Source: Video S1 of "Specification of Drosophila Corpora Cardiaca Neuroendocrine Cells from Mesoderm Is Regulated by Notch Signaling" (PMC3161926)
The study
The authors use genetic screens, mutants, lineage tracing and live imaging in Drosophila embryos to ask where the corpora cardiaca (CC) cells, which make adipokinetic hormone, come from and what controls their number, including the role of Notch signalling.

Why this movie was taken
It is the wild-type control, to be compared with a similar movie of a Notch mutant. It is a dorsal view of the head of a living embryo carrying glass5.2-RedHStinger, a red fluorescent nuclear reporter driven by a glass enhancer (shown here in greyscale). Glass is the earliest known marker of CC precursors; it is also expressed in larval eye precursors and brain primordia. Single panel. Embryos were mounted at stage 7 or 8 and imaged by widefield fluorescence; each frame is a projection of 35 planes 1 µm apart, taken every 2 min. The file has 38 frames, with no clock or scale bar visible in the first and last frames. Anterior is probably to the left, but this is not stated for the movie.

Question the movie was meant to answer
When and where do reporter-positive nuclei become visible in the head, and how does their number change over time?

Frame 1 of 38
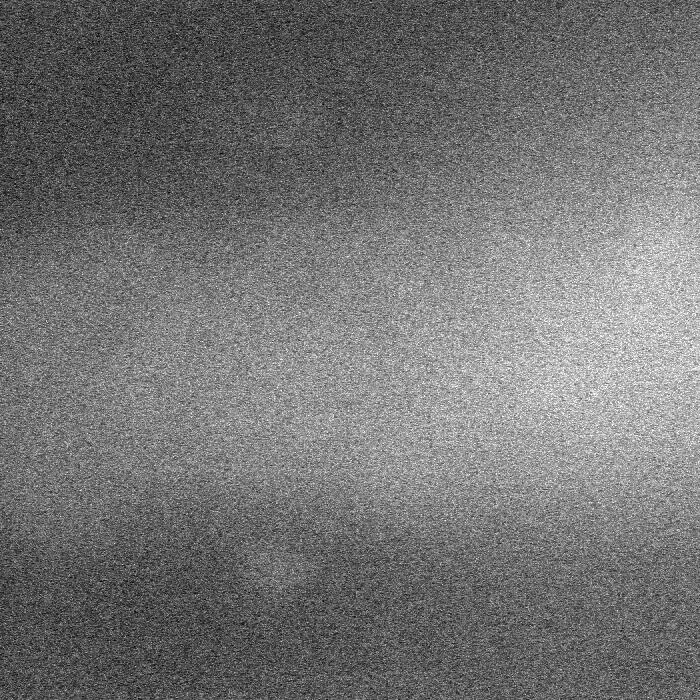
The corpora cardiaca are small endocrine glands whose cells secrete adipokinetic hormone, which in the larva mobilises stored fat and sugar, somewhat as glucagon does in vertebrates. In the embryonic head, a few cells on each side must leave the pool of undetermined neighbours and take this fate, and Glass is the earliest known marker of that choice; other work traces the gland to a pair of neuroblast-like precursors at stage 10 (PMC8733639). In many other fly tissues, Notch signalling between equivalent cells lets only some become precursors, so this wild-type embryo sets the normal timing and number against which the mutant will be judged. The reporter puts a stable red protein in nuclei where the glass enhancer is active, but the protein must be made, fold and mature before it shines, so visible nuclei lag behind the enhancer's activation. Brain and larval eye precursors also use glass, so a labelled nucleus is not automatically a CC precursor.

At the start, the head contains no resolvable reporter-positive nuclei. The broad glow along the embryo is probably yolk autofluorescence, blurred by widefield imaging. One faint, diffuse patch lies to one side of the glow, and a still fainter patch, close to the background level, lies at a matching position on the opposite side. Both could be early reporter in deep cells, and their symmetry makes stray background less likely, though the fainter one is not secure from this frame alone.

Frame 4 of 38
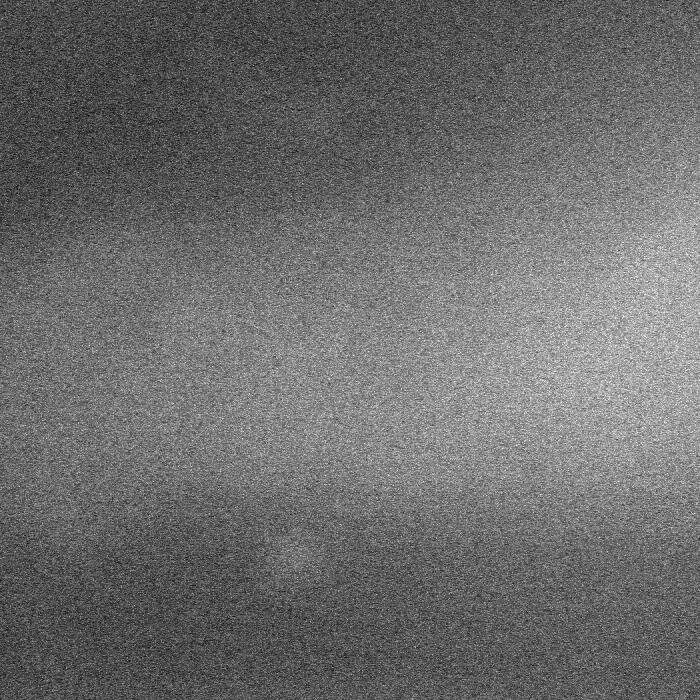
A small group of cells on one flank of the head probably has active glass enhancer and is beginning to accumulate mature reporter. The diffuse patch persists through these six minutes and becomes slightly more compact, as expected if fluorescent protein is concentrating in a few nuclei, although it isn't yet measurably brighter and single nuclei still cannot be separated or counted. The much fainter patch at a roughly matching position across the midline also persists. Paired sites would fit bilateral head primordia better than stray background, and the weaker side could simply lie deeper or be tilted away from the objective.

The stronger patch also shifts a little toward the midline and, if anterior is to the left, posteriorly. Head tissue may be carrying these cells, but small embryo drift or focus change could contribute. Whether they are CC, eye or brain precursors remains open.

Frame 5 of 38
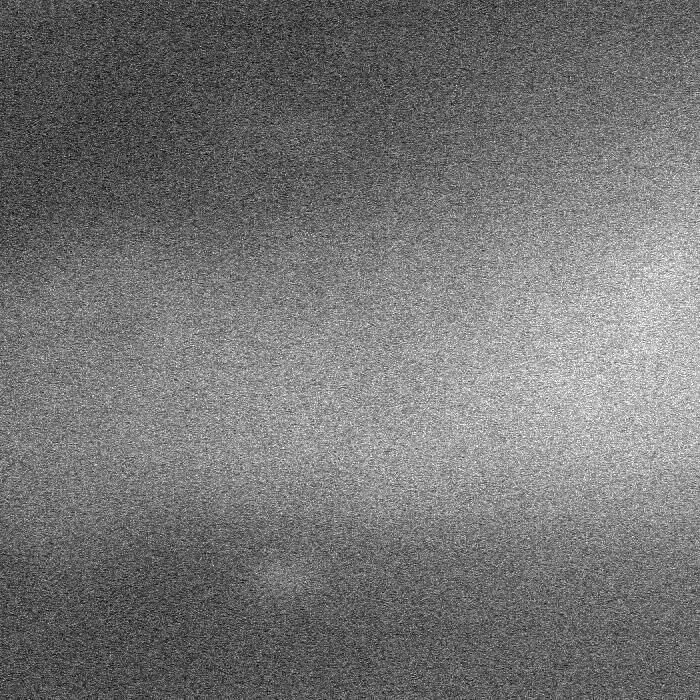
The labelled cells have made no clear progress in these two minutes: the patch on the flank is about as faint as before, and no separate nuclei can be counted. Two minutes is short compared with the time a red fluorescent protein needs to fold and mature, so a steady signal doesn't mean the glass enhancer is inactive. The matching patch across the midline remains barely above background, so bilateral expression is still only a possibility.

The stronger patch has moved outward and slightly forward, if anterior is to the left, and the edges of the yolk glow shift outward with it. This shared movement suggests that the whole embryo shifted or rolled a little, perhaps pushed by gastrulation movements or yolk flow, rather than that the reporter cells migrated. It reverses the inward, backward shift noted earlier, which weakens the idea that head tissue was carrying these cells in a set direction.

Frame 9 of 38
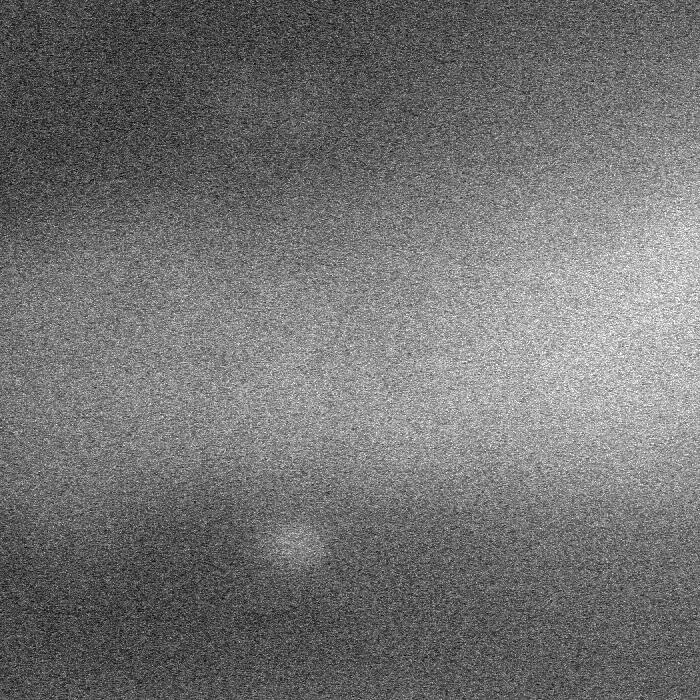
The cells on the stronger flank are most likely still accumulating mature reporter, which suggests their glass enhancer has been active for some time. Over these eight minutes their patch brightens gradually and tightens into a rounder spot. That strengthens the reading of a genuine reporter-positive cluster over stray background, although individual nuclei remain blurred together and can't be counted.

The cluster now lies closer to the midline, but the weak patch across the head shifted the same way, away from the midline, as did the yolk edge. The two sides are therefore not converging; the embryo probably rolled or drifted. A roll would lift the stronger flank toward the objective and turn the other away, which could exaggerate both the brightening and the left-right difference. However, most of the shift came in the first two minutes, while the brightening continued afterwards, so real accumulation probably contributes. The persistent weak patch favours paired primordia, but their fate is still undetermined.

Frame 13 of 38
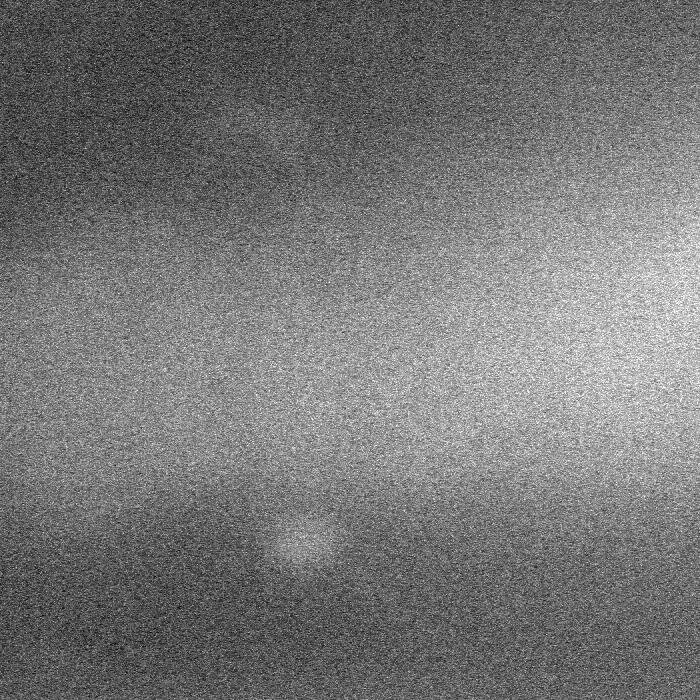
Cells on both sides of the head now probably have an active glass enhancer, with mature reporter building up on the weaker side as well. Over these eight minutes the faint patch across the midline becomes easier to tell from background, mostly in the last four minutes, and takes on a short, oblique, uneven form. This makes paired primordia more convincing, although the weaker side still lags in brightness.

The weaker patch also moves slightly toward the midline, while the stronger cluster barely shifts. A small roll back could lift the weaker side into better view, but the stronger cluster neither dims nor moves clearly outward, so a roll alone doesn't explain the change easily. Local tissue movement is possible.

The stronger cluster stays compact and looks slightly broader, with only a slight, uncertain gain in brightness. More labelled cells or simple blur could both broaden it, and without separate nuclei, cell number and fate remain unknown.

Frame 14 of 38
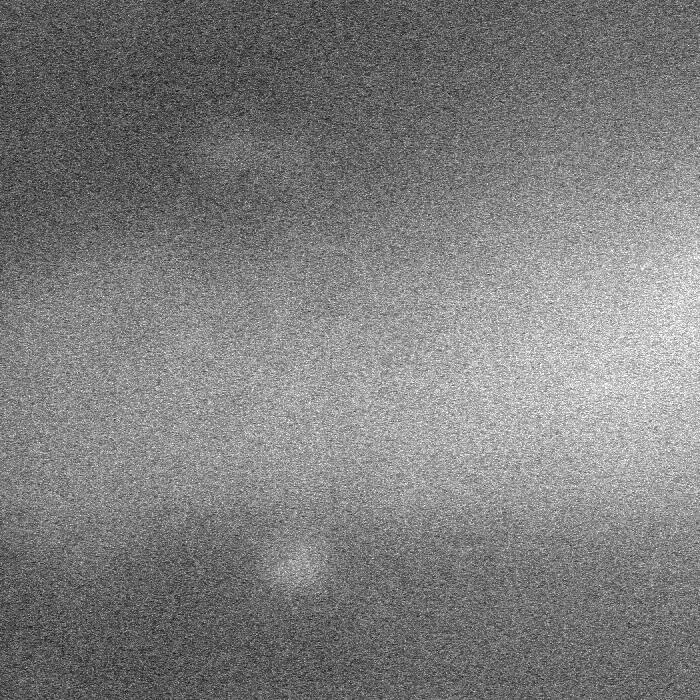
The labelled cells on both sides probably remain glass-positive and were carried by a movement of the whole embryo, rather than migrating themselves. In these two minutes the stronger cluster moves away from the midline and the weaker patch moves toward it, and both edges of the yolk glow shift the same way. As at frame 5, this fits a small roll or drift, perhaps driven by tissue movements or yolk flow.

Neither group clearly brightens or fades, so the swing in position is not matched by a large swing in visibility. This makes it less likely that embryo tilt alone produced the earlier brightening of the stronger cluster. The weaker patch also shifts forward, if anterior is to the left, further than its partner, and its oblique form becomes broader and flatter. Its cells may be rearranging, or different labelled nuclei may have come into focus. Nuclei still cannot be counted, so fate and number remain open.

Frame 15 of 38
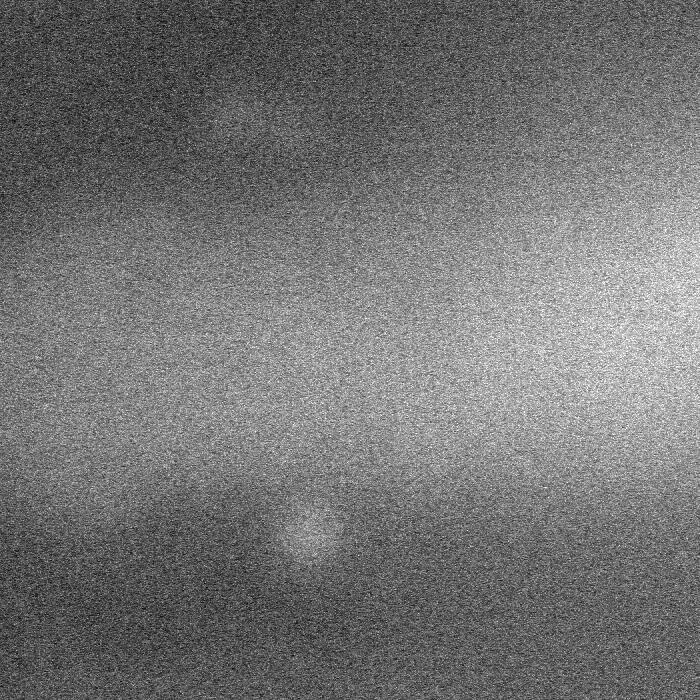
The labelled cells were most likely carried back by another movement of the whole embryo, with no sign that glass activity changed in these two minutes. The stronger cluster moves toward the midline, the weaker patch moves away from it by a similar distance, and the yolk edges shift the same way, largely reversing the previous swing. Both groups also move slightly backward together, if anterior is to the left. Such back-and-forth motion fits rocking or drift, perhaps driven by morphogenetic movements or yolk flow, better than directed migration.

Neither group clearly brightens. The stronger cluster becomes rounder and more even, losing its off-centre bright core; its nuclei may be shifting relative to one another, but a change in focus or tilt could do the same. The weaker patch keeps its broad, uneven form, which slightly favours a spread-out group of cells over a passing focus effect. Nuclei remain unresolved, so neither a gain in cell number nor CC identity can be inferred.

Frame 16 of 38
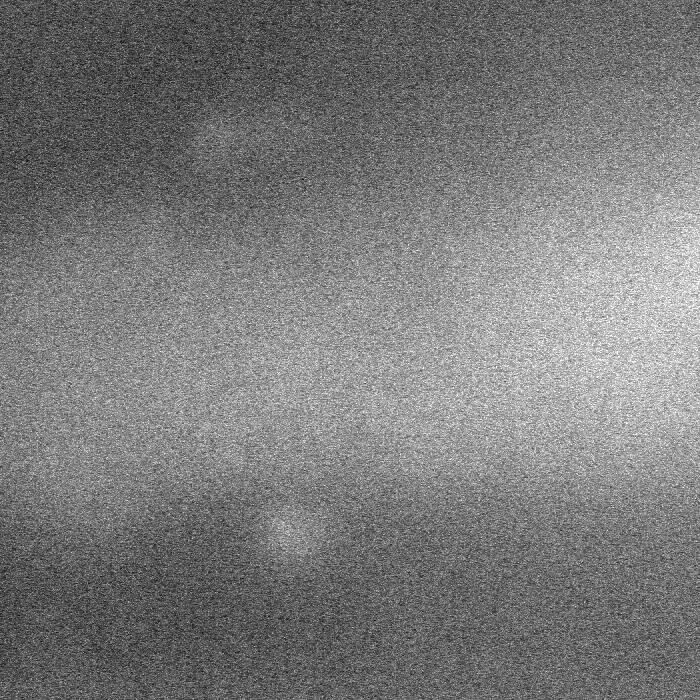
The labelled cells on both sides were probably carried forward together, if anterior is to the left, by movement of the embryo or the head tissue around them. This roughly undoes the backward shift of the previous two minutes, so there is still no sustained directed migration. The weaker group also moves slightly toward the midline while the stronger cluster keeps its distance, so a simple roll doesn't account for everything; local tissue deformation or a changing spread of in-focus nuclei could add to it.

The stronger cluster regains a brighter core, now on its forward, midline-facing side. Because the core returned so quickly, its loss at frame 15 was more likely a focus or tilt effect than lasting rearrangement of nuclei. The weaker group now has a brighter forward end and a faint tail behind it, perhaps because its nuclei differ in reporter level or depth. Neither group clearly gains total signal, and nuclei remain uncountable.

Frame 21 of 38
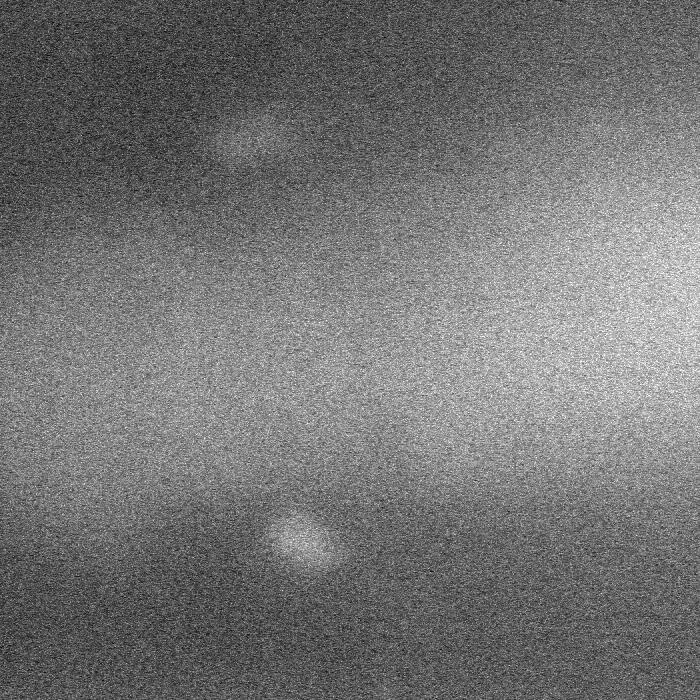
The labelled cells on both sides gain signal over these ten minutes, with the weaker group changing most: its total brightness roughly doubles, so mature reporter is probably accumulating there faster in proportion. The yolk glow stays about equally bright, so a change in exposure or display doesn't explain this.

On the stronger side, the round, even cluster becomes angular within two minutes, extends outward and, if anterior is to the left, backward, then holds a compact oblique oval. In that first step its peak brightens by about a third while its total rises by only about a sixth, so reporter became more concentrated as well as more abundant. Nuclei reforming after a division, cells packing together or a change in viewing angle could each do this. Later maturation in cells at the outer edge, division or rearrangement could each lengthen the group; the lasting shape favours biological change over the brief changes in its core seen earlier, but unresolved nuclei leave these open.

The weaker group is now a more even oval, slanted outward and backward like its partner's mirror image. That strengthens the case for paired primordia and suggests its bright forward end at frame 16 was temporary. The spacing between the groups changes little over this interval, and their fate is still undetermined.

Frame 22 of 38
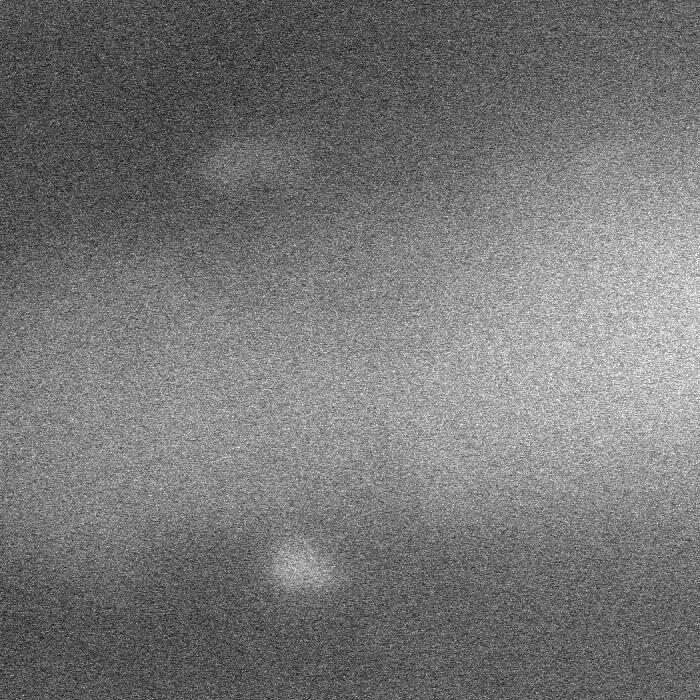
The labelled cells on both sides were most likely carried along by another movement of the whole embryo, with no sign of new glass activity in these two minutes. The stronger cluster moves away from the midline, the weaker group moves toward it by a similar distance, and the yolk edges follow. The spacing between the groups is therefore essentially unchanged, which fits drift or a small roll rather than migration.

The stronger cluster loses its slanted oval form and becomes more rounded and triangular without clearly brightening. This weakens my frame 21 reading that its elongation was lasting evidence of added or spreading cells. The weaker group stretches along the head axis and again looks uneven, with a brighter forward part. It also broadened and flattened during the similar shift at frame 14, so a changed viewing angle or focus probably contributes, although rearranging nuclei remain possible. Nuclei still can't be counted.

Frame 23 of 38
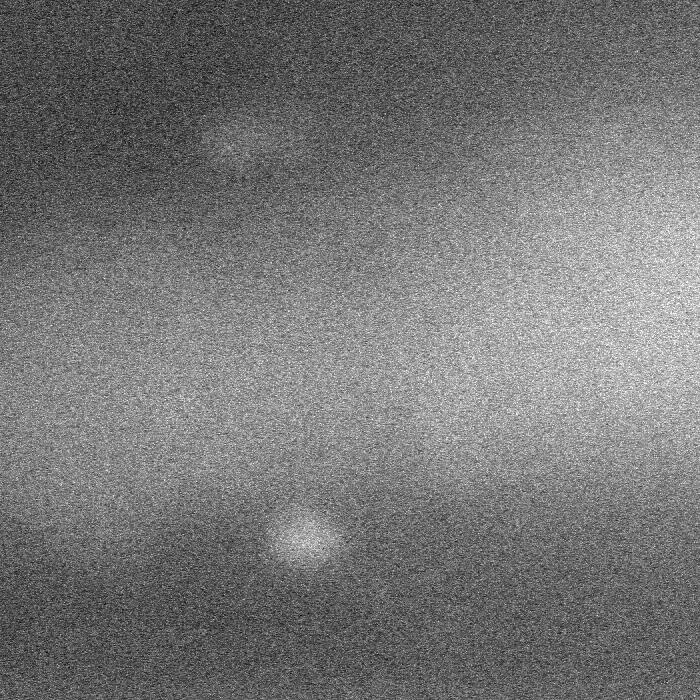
The whole embryo most likely swung back, carrying the labelled cells with it: the stronger cluster moves toward the midline, the weaker group moves away by a similar distance, and the yolk edges shift the same way. The spacing between the groups barely changes, so this largely reverses the previous two minutes' movement and again argues against directed migration.

The stronger cluster becomes rounder and fuller, losing its triangular outline, with at most a slight gain in brightness. Its outline has now changed twice in four minutes as the embryo swung, so these forms probably reflect tilt or focus more than cells being added or rearranged. The weaker group looks a little fainter, mainly in its rear part, leaving a forward spot with a dim tail. A small roll that lifts one flank and turns the other away could produce both changes, so they don't show a difference in glass activity. Both groups persist, as expected for a stable nuclear reporter, but nuclei remain uncountable.

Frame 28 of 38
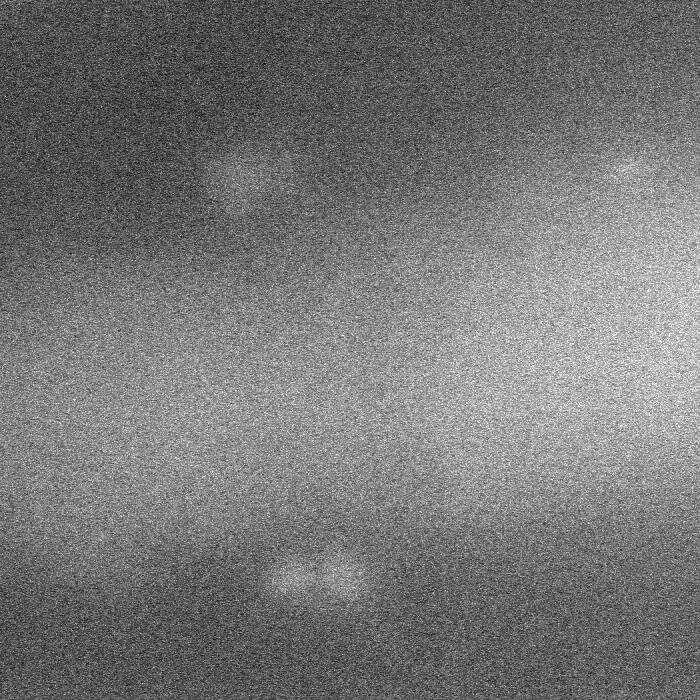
The labelled cells on the stronger side now form two neighbouring subgroups, possibly even two nuclei. Their round spot first stretches along the head axis over about six minutes, then splits into two lobes joined by a dim bridge, and the split persists in the next frame. Each lobe is dimmer than the earlier spot, while their combined signal stays about the same, so existing reporter was shared between two places rather than new reporter added. That resembles a precursor dividing. However, no reporter spilling from a nucleus in mitosis is visible, so overlapping nuclei moving apart remain possible; a newly maturing neighbour would have been expected to add signal. Frame 23's tilt explanation doesn't fit this steady separation well, because the split came before the largest whole-embryo shift.

The weaker group keeps a bright forward part with a faint extension behind it, and gains some brightness as that shift brings it toward the midline. Well behind it, if anterior is to the left, a small spot emerges at the yolk edge, very faint at first and clear by the current frame. It moves sideways with the embryo but also slips backward, and could be another glass-positive cell or autofluorescent material; it has no visible partner. CC identity remains unproven.

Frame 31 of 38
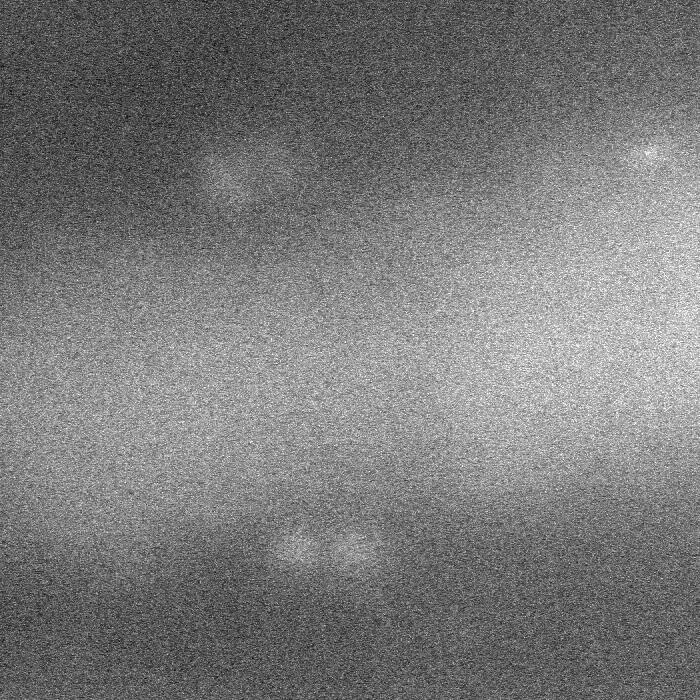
The labelled cells on the stronger side have stayed as two distinct subgroups for six more minutes, and their centres have moved slightly further apart. That makes a passing tilt effect less likely and fits either two daughters of a recent division or neighbouring precursors being separated by tissue movement. Neither lobe clearly brightens, so reporter accumulation explains little of this step.

The weaker group now also resolves into two parts, a brighter forward one and a dimmer one behind it. Two similarly arranged pairs strengthen the case for matching bilateral primordia, though each lobe may hold several nuclei.

The stronger pair moves steadily toward the midline with the yolk edge, while the weaker group barely moves sideways, so the gap between the sides narrows by about 7%. Head tissue may be converging, but a roll could foreshorten the weaker flank. The small rear spot sharpens and follows the yolk sideways, while moving further backward from the labelled groups; its identity remains open.

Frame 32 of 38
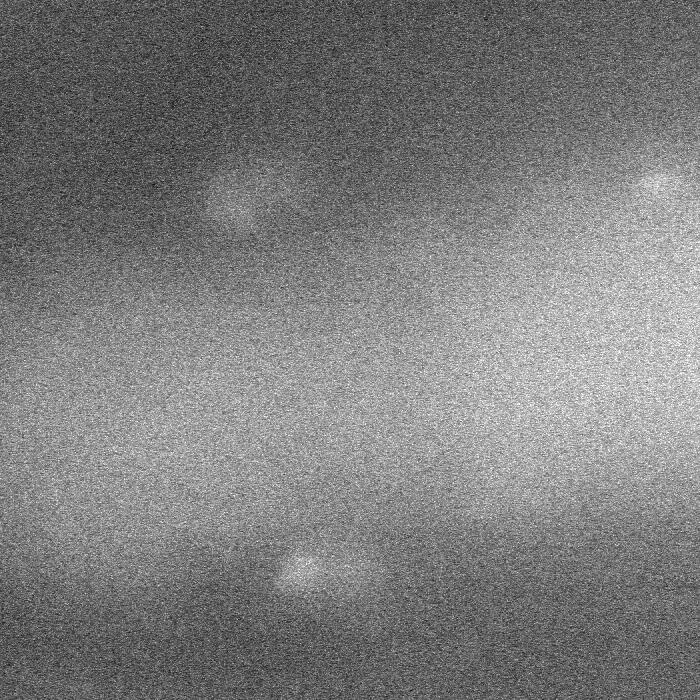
The labelled cells on both sides were most likely carried along by another whole-embryo swing. The stronger pair moves away from the midline, while the weaker group, the small rear spot and the yolk edges move the same way by a similar distance. The spacing between the two sides holds, so the narrowing seen by frame 31 isn't undone by a swing in the opposite direction. That makes a simple roll a less likely cause of it and leaves slow convergence of the head tissue possible.

Within the stronger pair, the forward subgroup becomes brighter while the rear one fades to a broader, diffuse patch, and the gap between them partly fills. The rear patch loses about a quarter of its central brightness but almost none of its total, so its reporter has spread out rather than been lost. Reporter dispersing through a cell whose nuclear envelope has just broken down at the start of mitosis would look like this. Nuclei spreading apart, or sinking into deeper, more scattering tissue, could look similar. Depth alone is the weaker explanation because each image combines 35 planes and the forward neighbour stays sharp. The weaker group keeps its brighter forward part and dim rear extension. Cell number and fate remain open.

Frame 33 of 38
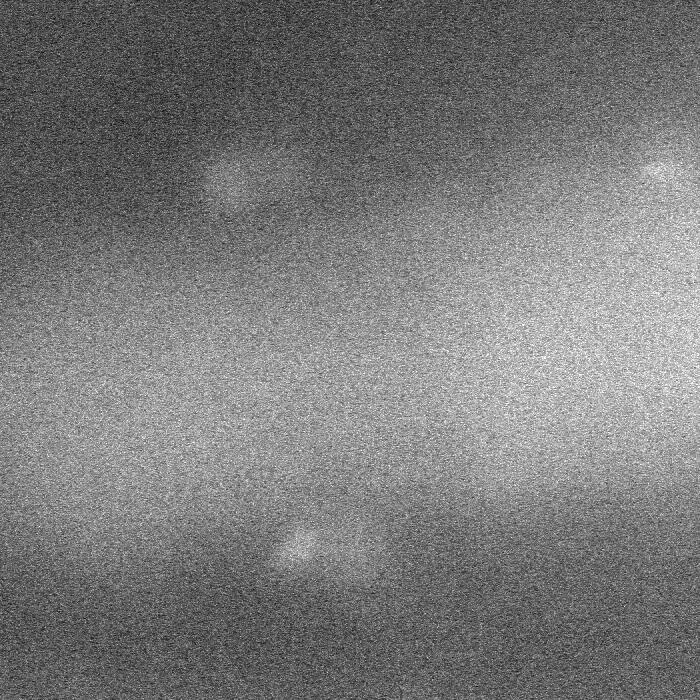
The whole embryo most likely swung back, carrying the labelled cells on both sides: the stronger pair moves toward the midline while the weaker group, the small rear spot and the yolk edges shift the same way. The spacing between the two sides barely changes over these two minutes, and it keeps the narrower value reached by frame 31.

Within the stronger pair, the forward subgroup stays bright and compact, while the rear one remains a broad, dim haze. The swing has largely reversed, yet the rear subgroup's sharp outline hasn't returned, which argues against viewing angle as the reason for its loss. A rear nucleus in mitosis would release reporter into its cytoplasm and could look this diffuse for a few minutes, but cells sinking deeper or spreading apart would look similar. Recondensation into daughter nuclei would favour division.

The weaker group keeps its two-part form, so paired subgroups on both sides remain plausible, though nuclei can't be counted.

